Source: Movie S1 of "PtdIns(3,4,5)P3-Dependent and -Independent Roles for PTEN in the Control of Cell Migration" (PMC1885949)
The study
The authors electroporate early chick embryos (stage HH2-3) with GFP or GFP-PTEN constructs, graft labelled primitive-streak tissue into unlabelled host embryos of the same stage, and test what PTEN, which dephosphorylates the PI3K product PtdIns(3,4,5)P3, does in the behaviour of mesoderm cells.

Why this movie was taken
It compares three conditions, one per row: GFP alone (top, control), wild-type GFP-PTEN (middle), and GFP with the PI3K inhibitor LY294002 at 50 µM (bottom). Each embryo carries two grafts, one in the anterior and one in the posterior streak; in a related figure anterior is right and posterior left, probably also here. Left panels: fluorescence of the transfected cells (white). Right panels: cell traces, built by adding successive images; the meaning of green versus yellow is not stated. Wide-field 2.5x time-lapse, one image every 3 min according to the methods, about 7 h in total. No clock or scale bar.

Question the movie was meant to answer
Do cells leave the anterior and posterior grafts in each condition, and if so, what paths do they take?

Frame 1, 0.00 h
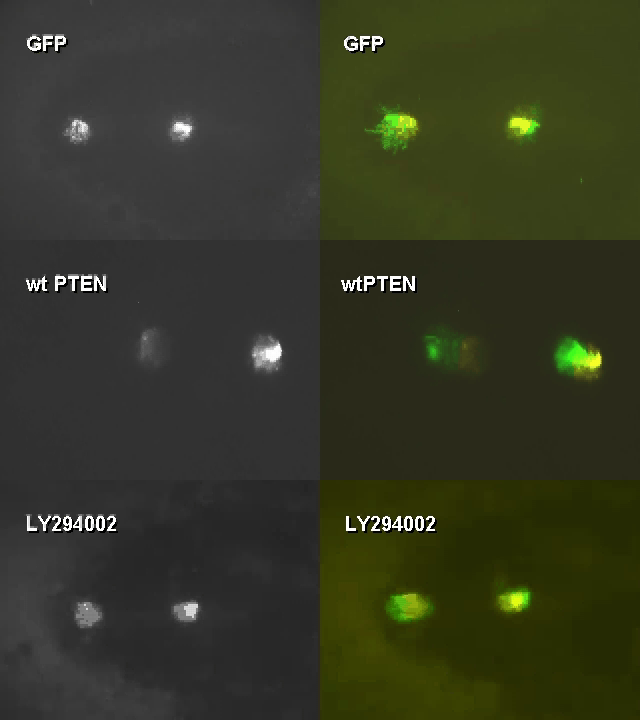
The system is the gastrulating chick embryo, where epiblast cells enter the primitive streak, undergo an epithelial-to-mesenchymal transition (EMT), loosen from their neighbours and crawl away as mesoderm between epiblast and hypoblast. From other work, posterior streak cells spread outward toward extraembryonic territory, whereas anterior cells move out and later turn back toward the midline, guided partly by FGFs. PI3K makes PtdIns(3,4,5)P3, which often supports protrusion and polarity, and PTEN removes it. Excess PTEN therefore tests whether lowering this lipid, or another PTEN activity, alters cell departure or steering; LY294002 blocks PI3K itself, so comparing the two helps separate these possibilities.

At the start, labelled cells in all three hosts are still gathered in two compact grafts on the streak axis, with no dispersed population in the fluorescence views. The posterior PTEN graft is faint, probably because it contains fewer or weaker expressing cells, so few escaping cells there would be hard to detect. The traces already combine several images: fine tracks fringe the posterior GFP graft, suggesting individual cells are beginning to move, while the PTEN and LY294002 traces are smoother and blunter. Those could reflect whole-graft or tissue displacement, so they do not yet show failed migration.

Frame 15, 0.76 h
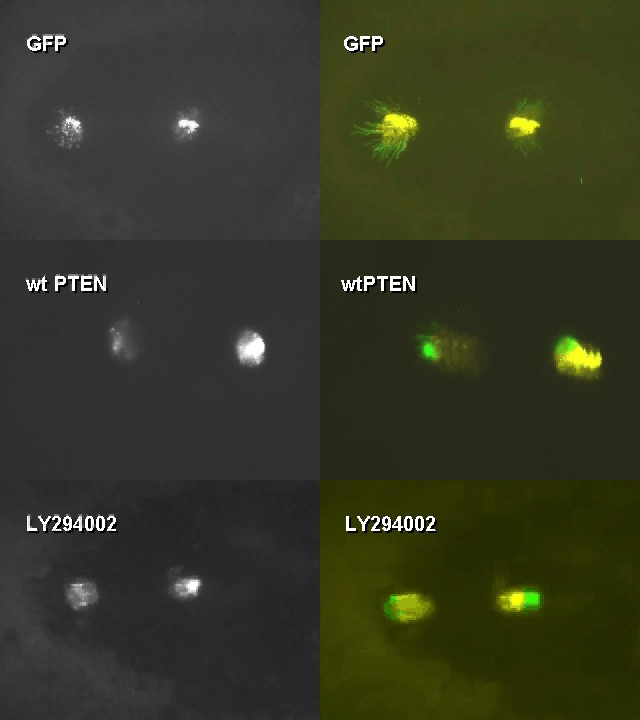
In the control host, GFP mesoderm cells have begun to leave the posterior graft: the cluster loosens into separate cells, and their tracks lengthen into a fan pointing posteriorly and laterally. This strengthens the earlier hint of individual migration. Fewer cells leave the anterior graft, with short, mainly lateral tracks, and there is no turn toward the midline yet.

The PTEN anterior graft stays cohesive and becomes rounder. Its stepped trace fits displacement of the whole graft, so motion alone is not evidence of cell departure. The faint posterior graft has a few bright points and fine tracks at its edge, so limited escape remains possible. Both LY294002 grafts remain mostly compact, with a faint haze beside the anterior one that could be early leavers.

The two grafts move slightly apart in all three hosts, probably through streak elongation, suggesting that tissue-scale movement continues under PI3K inhibition. Embryo drift adds to the PTEN and LY294002 displacements.

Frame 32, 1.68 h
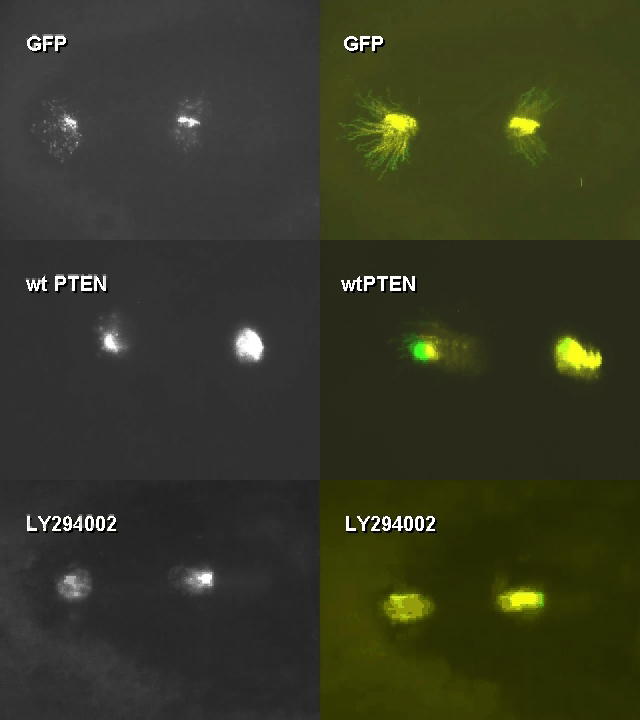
Control mesoderm cells are now leaving both grafts. The posterior GFP graft has broken into scattered single cells around a small remaining core, and its tracks extend into a wider posterior-lateral fan. Anterior cells, slower to start, now move out on both sides of the streak, some tilting anteriorly, with no turn toward the midline. Each graft keeps a bright core on the axis, so departure is gradual, probably as successive cells complete EMT and enter the mesoderm.

The anterior PTEN graft remains cohesive. A few cells edge out of the posterior one, mostly on one side, while its core brightens, perhaps through GFP-PTEN accumulation or cell crowding.

Under LY294002, neither graft produces a fan. The two grafts separate further than in the other hosts, supporting continued streak extension without PI3K activity. The anterior graft's haze now trails posteriorly, making graft stretching more likely than early cell escape. Compactness alone cannot distinguish failed EMT from poor motility.

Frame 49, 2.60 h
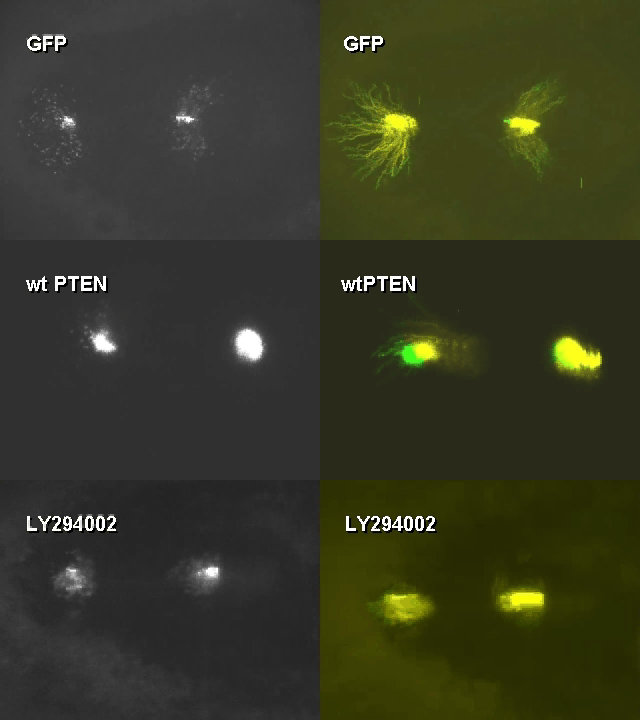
Control mesoderm cells keep migrating persistently, with paths set by their streak origin. The posterior GFP cells spread farther apart and extend a wide fan of mostly diverging tracks, while the anterior cells form two wings that move outward and tilt anteriorly, still without returning to the midline. Such sustained headings fit guided migration better than random wandering, probably involving FGF cues; the axial cores persist as sources or slow leavers.

The anterior PTEN graft becomes a smooth, rounded mass, consistent with strong cohesion or failed EMT, although its saturated signal could smooth over loose cells at the rim. The posterior core shifts posteriorly, a few cells extend longer tracks ahead of it, and fainter tracks sweep out along one flank. The block there is therefore incomplete, and escape is already partly lateral, perhaps because expression varies between cells.

Under LY294002, the posterior graft develops a ragged edge, and the anterior haze broadens sideways as well as trailing posteriorly. That weakens my stretching explanation: some cells are probably loosening, but their short tracks suggest they travel poorly without PI3K activity.

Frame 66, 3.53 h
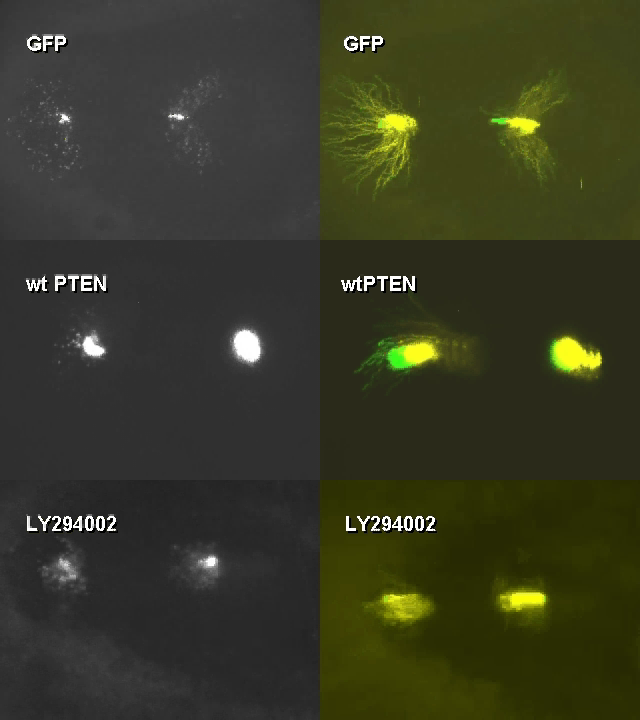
Control mesoderm cells keep moving outward, and the anterior source now behaves differently. The posterior GFP fan spreads further while its core shrinks, so departing cells are still depleting the graft. Anterior cells advance their wings only modestly, but the bright axial core shifts posteriorly and adds a short midline track, leaving the wings in a V ahead of it. This is probably axial tissue being carried along the streak, perhaps early regression, rather than leavers returning to the midline. The two control cores have stopped separating and draw slightly closer, whereas the PTEN and LY294002 grafts still move apart.

The anterior PTEN graft stays intact. Its posterior counterpart slides posteriorly while a growing minority of cells spreads ahead of it and along one flank on lengthening, diverging tracks. Roughly 25 separate cells can be picked out beyond its core, against about 80 around the control one, so these escapers are motile but late or few.

Under LY294002, both grafts loosen further into grainy halos without forming long fans. This favours cell detachment with poor travel, and suggests that lowering PtdIns(3,4,5)P3 alone may not explain the cohesive anterior PTEN graft.

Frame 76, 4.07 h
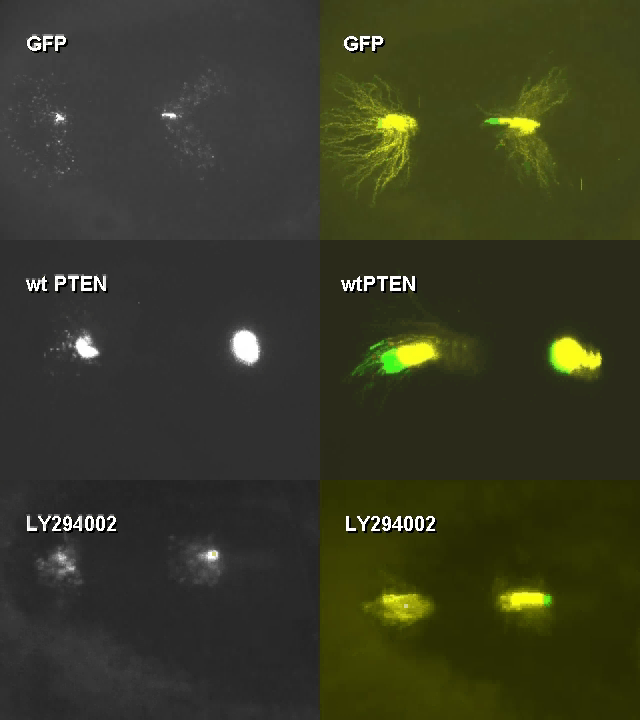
Control mesoderm cells keep dispersing while the axial tissue behind the anterior wings moves the opposite way. The anterior core narrows and slides further posteriorly as its wing cells edge outward and anteriorly, so the V deepens and its arms swing slightly closer to the axis. This supports early streak regression or convergence-extension at the midline, and no wing cells have turned back yet. Posterior GFP cells thin out as the leading ones approach the field edge, so the fan's slower growth need not mean they have stopped.

The posterior PTEN core slips further posteriorly and its escapers keep moving ahead of it and out along the flanks, still far fewer than in control, whereas the anterior mass still releases no visible cells.

Under LY294002, the two bright cores keep moving apart, the anterior one leading its grainy halo and the posterior one shifting the other way. The streak is therefore probably still extending, perhaps delayed relative to control. Relative core movement could explain part of the trailing halo, but its sideways breadth still suggests loosened cells that travel little without PI3K activity.

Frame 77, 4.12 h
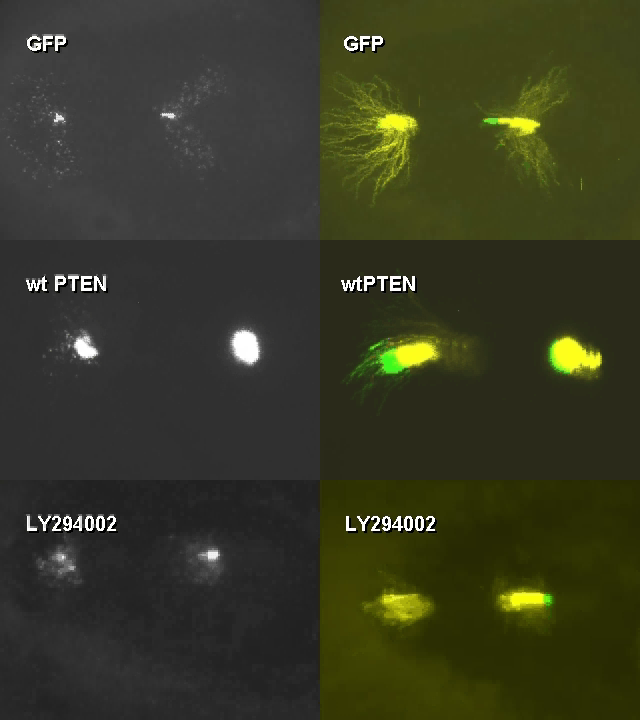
The three embryos hold their behaviours over this single 3 min step, with no new departures or turns. That is expected: chick mesoderm cells typically crawl at roughly one to a few micrometres per minute, so a cell would cover about a body length at most. In the control, the anterior axial core may edge posteriorly and the wings keep their V. The posterior PTEN escapers' tracks perhaps lengthen slightly, while the anterior PTEN mass stays intact.

Under LY294002, the halos around both grafts look smoother and the anterior one fainter, but the whole panel blurs at once, so this is image compression rather than cells re-adhering or disappearing. It also means that the graininess I used earlier as a sign of detached cells is weak evidence. The halos' sideways breadth still supports some loosening with little travel, but individual cells cannot be counted here.

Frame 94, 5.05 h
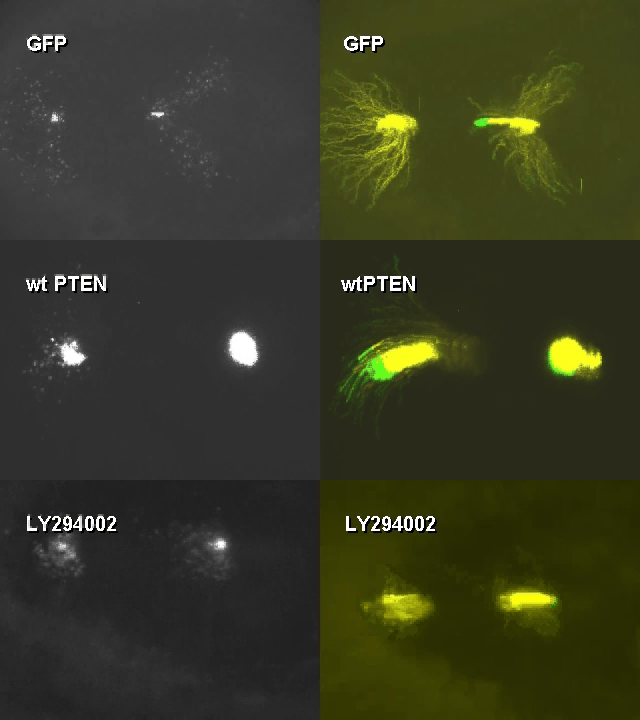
Control mesoderm cells keep crawling outward as the axial tissue retreats. The anterior wings lengthen, but because their apex slides posteriorly while their tips advance, the V sharpens: its arms now lie about 40-50 degrees from the midline. The narrow core closes on a posterior core that moves much less, and a few late leavers add short tracks beside its path. Sustained regression or midline convergence-extension therefore looks more likely, and wing cells still show no return.

The posterior PTEN graft sheds many more cells, now visible on both flanks, and its core becomes irregular as it moves posteriorly. The separate cells around it have nearly doubled within an hour to about 50, and their tracks form a broadening fan. Excess PTEN here delays or limits departure without abolishing motility, perhaps depending on expression level. The anterior mass barely moves and releases no visible cells, so whole-embryo drift cannot explain the posterior core's shift; axis extension could, because the LY294002 grafts are also moving apart.

Under LY294002, the anterior core still advances anteriorly, opposite to control, perhaps reflecting delayed axial development. Its speckled halo spreads on both sides and trails posteriorly, strengthening the case for detached cells. They disperse only a short way, so PI3K inhibition probably impairs efficient or directed travel more than detachment.

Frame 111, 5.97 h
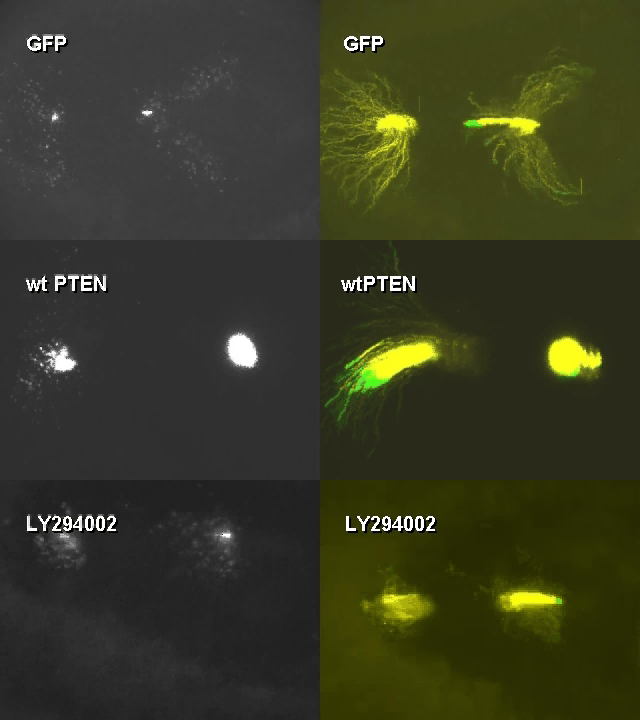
Control mesoderm cells keep moving while axial tissue regresses. The anterior core slides further posteriorly as a small, narrow cluster, and the leading wing cells now gain ground anteriorly with little further lateral spread. Tracks at both wing tips bend anteriorly, a change of heading, but none returns to the midline. A few later leavers trace short curves beside the retreating core, so this axial tissue still sheds mesoderm.

The posterior PTEN graft has caught up in numbers. About 75 separate cells now lie beyond its core, close to the roughly 85 around the control core, although some control cells have left the field. They spread posteriorly and well out on both flanks as the core shifts. Excess PTEN therefore seems to delay posterior departure rather than hold most cells back, although brightening GFP-PTEN could make early leavers easier to see now. The anterior PTEN mass stays intact, so the block is specific to that graft, possibly through higher expression or stronger adhesion.

Under LY294002, separate cells become clearer in the anterior halo, and one or two leave short, crooked tracks behind it. This strengthens the evidence for detachment with limited travel. The core advances and narrows, through convergence-extension, continued loss of cells, or both. Sideways movement shared by both grafts is probably embryo drift, largely absent from the traces.

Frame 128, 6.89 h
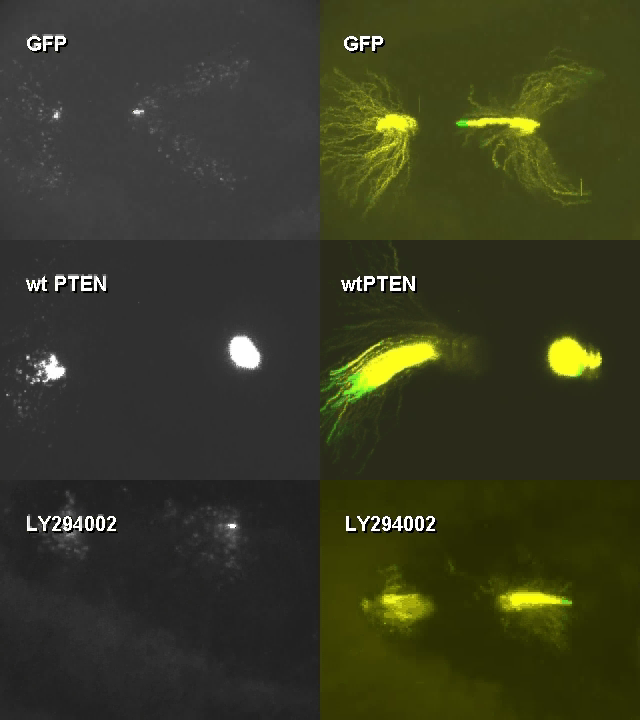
Control mesoderm cells keep advancing as two anterior wings, and the leading cells have almost stopped moving away from the axis. Tracks at both wing tips run nearly parallel to the midline, and those at one tip curve slightly back toward it, perhaps the start of the inward turn known for anterior streak cells (PMC3394114). No wing cell reaches the midline. The axial core slides further posteriorly, consistent with continued regression.

The posterior PTEN graft fragments further as its core moves posteriorly, and its many escapers fan out over both flanks and toward the field edge. The anterior mass barely moves and still sheds no visible cells, though dim leavers could be missed in its glow.

Under LY294002, loosened cells spread a little farther sideways around the small anterior core, which still advances, and the posterior cells broaden across the axis. The anterior cells reach about two-thirds as far from the axis as the control wings and form no such arms, so travel is impaired but not abolished. If the inhibitor lowered PtdIns(3,4,5)P3 effectively, PTEN's stronger retention of anterior cells probably involves another activity, perhaps blocking EMT; one embryo per condition cannot prove this.

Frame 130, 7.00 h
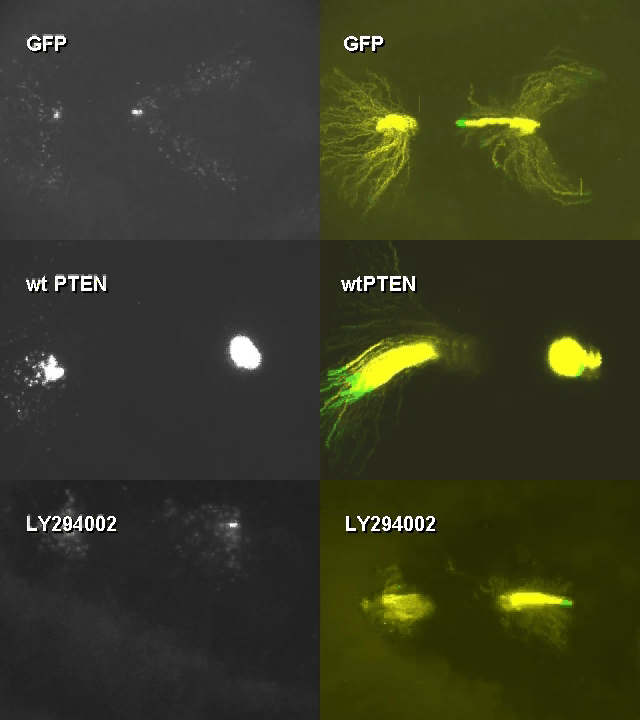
The three embryos keep the same behaviours over these last 6 min, too short for crawling mesoderm cells to reach new territory. The control axial core slips marginally further posteriorly while the anterior wings hold their V, so the movie ends before any wing cell has returned to the midline. In the PTEN host, the posterior core edges posteriorly behind its dispersed escapers, whereas the anterior mass keeps its smooth outline and releases no visible cells. The LY294002 anterior core advances only slightly, and its halo does not measurably spread.

One caution applies to my PTEN-LY294002 comparison. Excess PTEN acts only in grafted cells, whereas the inhibitor probably reaches the host too. In other chick gastrulae, LY294002 nearly abolished FGF4 transcripts (PMC3071786), and FGF4 attracts mesoderm cells, so poor travel could partly reflect lost guidance. The combined result still fits PTEN blocking departure from the anterior graft but only delaying it from the posterior one, and PI3K supporting efficient travel after cells loosen, within the cells, through the host, or both.

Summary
In the gastrulating chick embryo, cells undergo EMT in the streak, loosen and crawl away as mesoderm along paths that depend on their streak level. Control GFP cells are leaving the posterior graft by 0.76 h and both grafts by 1.68 h. Posterior cells form a wide posterior-lateral fan; anterior cells form two wings that tilt anteriorly, both tips turning along the axis by 5.97-6.89 h. The anterior axial core moves posteriorly, clearly by 3.5 h, probably with early streak regression, so the wings' V deepens and sharpens.

With excess PTEN, the anterior graft is a smooth mass by 2.60 h and releases no visible cells through 7.00 h, fitting blocked EMT or strong cohesion. The posterior graft loses cells late: few at 2.60 h, about 50 at 5.05 h, and by 5.97 h nearly as many as control, while its core slides posteriorly. Under LY294002, both grafts loosen into halos, clearest by 5.97 h, but anterior cells reach only about two-thirds as far from the axis as in control. Detachment and efficient travel therefore seem separable: PTEN blocks or delays the first, and PI3K supports the second.

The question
Control cells leave both grafts: posterior cells diverge posteriorly and laterally, while anterior cells move outward and then anteriorly (2.60, 4.07 and 7.00 h). With GFP-PTEN, no cells visibly leave the anterior graft, but many eventually leave the posterior one, heading posteriorly and out over both flanks (5.05-7.00 h). Under LY294002, cells loosen from both grafts into broad halos without long, ordered paths (5.97 and 7.00 h).

The movie answers clearly for control and the posterior PTEN graft, and partly for the rest. Saturated PTEN fluorescence could hide dim leavers, brightening could exaggerate the posterior delay, and LY294002 traces resolve only a few crooked single-cell paths. No control wing cell reaches the midline, although tracks at one wing tip bend slightly inward. One embryo per condition cannot establish reproducibility.

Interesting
1. The two grafts close up in control, from a maximum near 2.2 h to about two-thirds of it, but their spacing grows by roughly 50-60% under both PTEN and LY294002. PI3K inhibition may delay the switch from streak extension to regression. However, the PTEN host is itself untransfected and undrugged, so different graft levels or embryo stages could explain the contrast equally well. The opposite directions are clear; the cause is uncertain. Stage-matched grafts with node markers and inhibitor washout would test this.

2. PTEN retains anterior cells but only delays posterior ones. Expression dose, or regional differences in adhesion or EMT, could explain this. In other work, membrane-targeted PTEN completely blocked EMT, perhaps through a protein substrate (PMC3394114), and most PTEN-overexpressing cells stayed in the streak at 30 h (PMC3683161), so the late posterior escape here deserves explanation. I am confident of the difference in this movie, but not of its cause. Swapping grafts between levels, matching GFP-PTEN intensity, staining basement membrane and N-cadherin, and using lipid-phosphatase-dead PTEN would separate these; E-cadherin may be a poor readout, because FGF-dependent movement through the chick streak does not track its level (PMC3071786).

3. The posterior PTEN core slides far posteriorly while shedding cells, whereas the control core shifts much less. Its separation from the anterior graft grows about as much as under LY294002, so host-axis extension carrying both grafts apart is the simplest explanation. Collective migration or pulling by escapers remains possible. The displacement is clear; the mechanism is a guess. Labelling neighbouring host cells would reveal tissue flow, and ablating escapers would test pulling.

